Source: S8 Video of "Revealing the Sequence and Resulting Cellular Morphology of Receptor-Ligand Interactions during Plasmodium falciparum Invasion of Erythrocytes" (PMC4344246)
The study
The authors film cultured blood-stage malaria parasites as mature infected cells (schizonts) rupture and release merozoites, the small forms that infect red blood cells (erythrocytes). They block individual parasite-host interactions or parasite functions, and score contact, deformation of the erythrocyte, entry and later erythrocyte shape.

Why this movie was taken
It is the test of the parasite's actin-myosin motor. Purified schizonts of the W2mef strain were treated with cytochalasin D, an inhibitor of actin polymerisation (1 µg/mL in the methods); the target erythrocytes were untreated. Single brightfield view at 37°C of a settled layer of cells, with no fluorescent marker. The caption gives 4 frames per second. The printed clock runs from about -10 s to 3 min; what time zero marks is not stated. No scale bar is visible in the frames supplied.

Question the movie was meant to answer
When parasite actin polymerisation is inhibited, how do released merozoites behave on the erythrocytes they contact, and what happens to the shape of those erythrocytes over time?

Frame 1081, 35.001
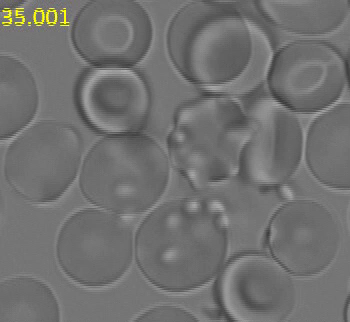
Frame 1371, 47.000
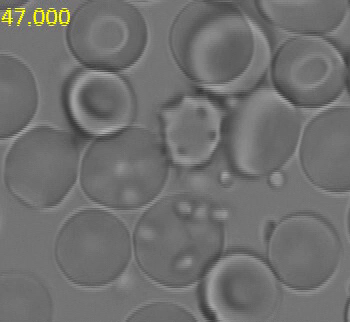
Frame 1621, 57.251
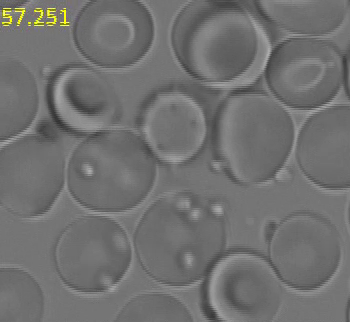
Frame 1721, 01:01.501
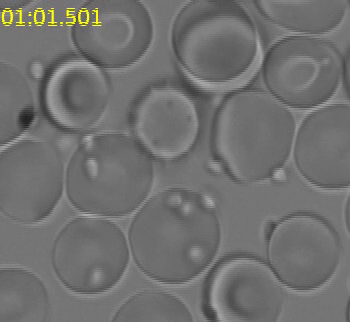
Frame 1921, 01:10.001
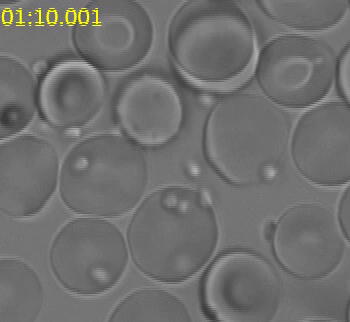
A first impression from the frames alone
Bright merozoites stop being visible on two hosts just as those hosts spike. Seen: several bright merozoites lie over the first host at 28-35 s and a trio lies on the second until about 87 s. Once each cell is spiked and contracted (by about 44 s and 95 s), its face shows only small dark spots, and only one oval body at a spike tip can be proposed as a trio member. Smooth hosts keep their bright merozoites visible for over a minute. Inference: contraction and rapid membrane movement may shed weakly bound parasites, spikes and altered optics may hide them, or a parasite may have entered unseen. The conclusion that no entry occurred depends on which is true. The unusually large dark spot on the second echinocyte at about 98-115 s lies in the same part of the cell and deserves direct inspection.

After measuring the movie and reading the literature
Parasites shift to the rim of spiking cells
On two red blood cells touched by drug-blocked malaria parasites, the parasites stopped showing on the cell's face as it shrank and spiked; four of the seven I followed moved to an edge or spike or were left outside, three were lost from view in a crowded rim, and none was seen to enter.

Limits first. There is no parasite dye, membrane label or z-stack, so neither the height of a parasite nor its side of the membrane was measured, and three of the seven bodies I followed were lost. Only two of the four spiking hosts were studied.

Merozoites treated with cytochalasin D cannot drive themselves into red cells, yet can make them shrink and spike. The first reader saw bright parasites stop showing on two hosts as they spiked. That is real in both. On the first host the two best-tracked bodies fade at about frames 1080-1120, as the outline crumples; on the second the trio fades at frames 2345-2417. Two of the trio had dimmed slightly beforehand.

They do not all simply vanish. Four of seven go to an edge, a protrusion or outside. One trio member keeps its place while the edge withdraws, is briefly a blurred bright body outside, then fades. The other two enter a protrusion, where only one body is certain later. The mobile body on the first host nears the edge, is poorly visible for some frames, and a body then sits in the gap outside. The remaining three are lost in the crowded left rim, and at least two blurred bodies on the second host were not followed.

A bystander beside the second host turns from bright to a dark ring, so brightness alone does not report presence. Height is the likely reason but is untested, as is cell rounding as the cause of the shift.

The RON2-peptide host also loses bodies from its face and has several at its rim, but some were there already, one becomes faint, and an invasion is labelled on it. R1-peptide hosts keep bodies at their rims. Both are consistent, not proof.

Entry is unlikely: in untreated parasites it takes about ten seconds and spiking follows some half-minute later, whereas here the best-tracked bodies are on the face when buckling starts; the paper lists no invasions in 19 ruptures. But an empty-looking echinocyte is no proof, because internal parasites in the untreated S1 movie nearly disappear when their host rounds.

The large dark spot becomes two small spots at about frame 3041, fitting spikes seen end-on better than a parasite.

The paper reports echinocytosis without invasion and detachment before it, not this repositioning. The nearest paper opened, PMC8184214, shows an attached merozoite on a cytochalasin D echinocyte. What is left is a modest caution for scoring brightfield movies.

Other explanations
1. Unseen entry by one or more bodies (about 0.05). For: in S1 a cell with internal parasites visible before spiking looks almost empty when rounded (frames 2661-3231; spots show again at 4181-4561), so an empty-looking echinocyte is not proof; three bodies are untracked; cytD with Fluo-4 erythrocytes gave 7 invasions in 17 ruptures. Against: untreated entry takes 10-11 s and spiking follows 31-38 s later on average, while here the best-tracked bodies are still on the face when the outline starts to buckle; 0 invasions in 19 cytD ruptures with plain erythrocytes.
2. True shedding by the moving membrane. For at least one body (T3) about 0.35; as the main cause about 0.1. T3 is left outside and fades, but may be out of focus or tethered.
3. Optical hiding without displacement as the main cause (about 0.12). Possible for A, B and C; against it, four bodies move.
4. The large dark spot is one or more merozoites (about 0.15). It lies near the trio, merozoites can look dark, and two small spots could be two bodies; against, similar spots appear on host 1 and shrink with its spikes.
5. Compression or splicing artefact (about 0.02): no repeated or jump frames.

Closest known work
Nearest: PMC8184214 (passages opened): cyt-D live assay in which attached merozoites trigger echinocytosis, with an image of an echinocyte and its attached merozoite; no tracking of face-on bodies through spiking in the passages read.
PMC8206130 (passages opened): lattice light-sheet with R1 or cytochalasin D; no entry, echinocytosis to a sphere with 10 or more spicules; no rim displacement found in the passages read.
PMC4344246 (source, passages opened): same movie and main result.
PMC11449297 (passages opened): attachment force; echinocytes not measured.
PMC4687929 (passages opened): nothing closer.
Left as new: only the frame-by-frame position of 4 of 7 bodies as two hosts spike, with one body left outside.

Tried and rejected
Nearest-peak tracking fails once rims brighten, so later identities are by eye. Automatic rim fits and interior blob counts on rounded host 1 were mis-centred; the hand-centred repeat still gives spots beyond +-3 (minimum -6.5 to -13.6, maximum 9.0 to 14.5), which may be rim, spikes or internal bodies, so no empty-interior claim is made. The dark-spot window of a check and one seed of a check drifted onto spikes and were dropped. A check was over-brightened and replaced by a check. A control-body track in a check drifted off its target and was not used.

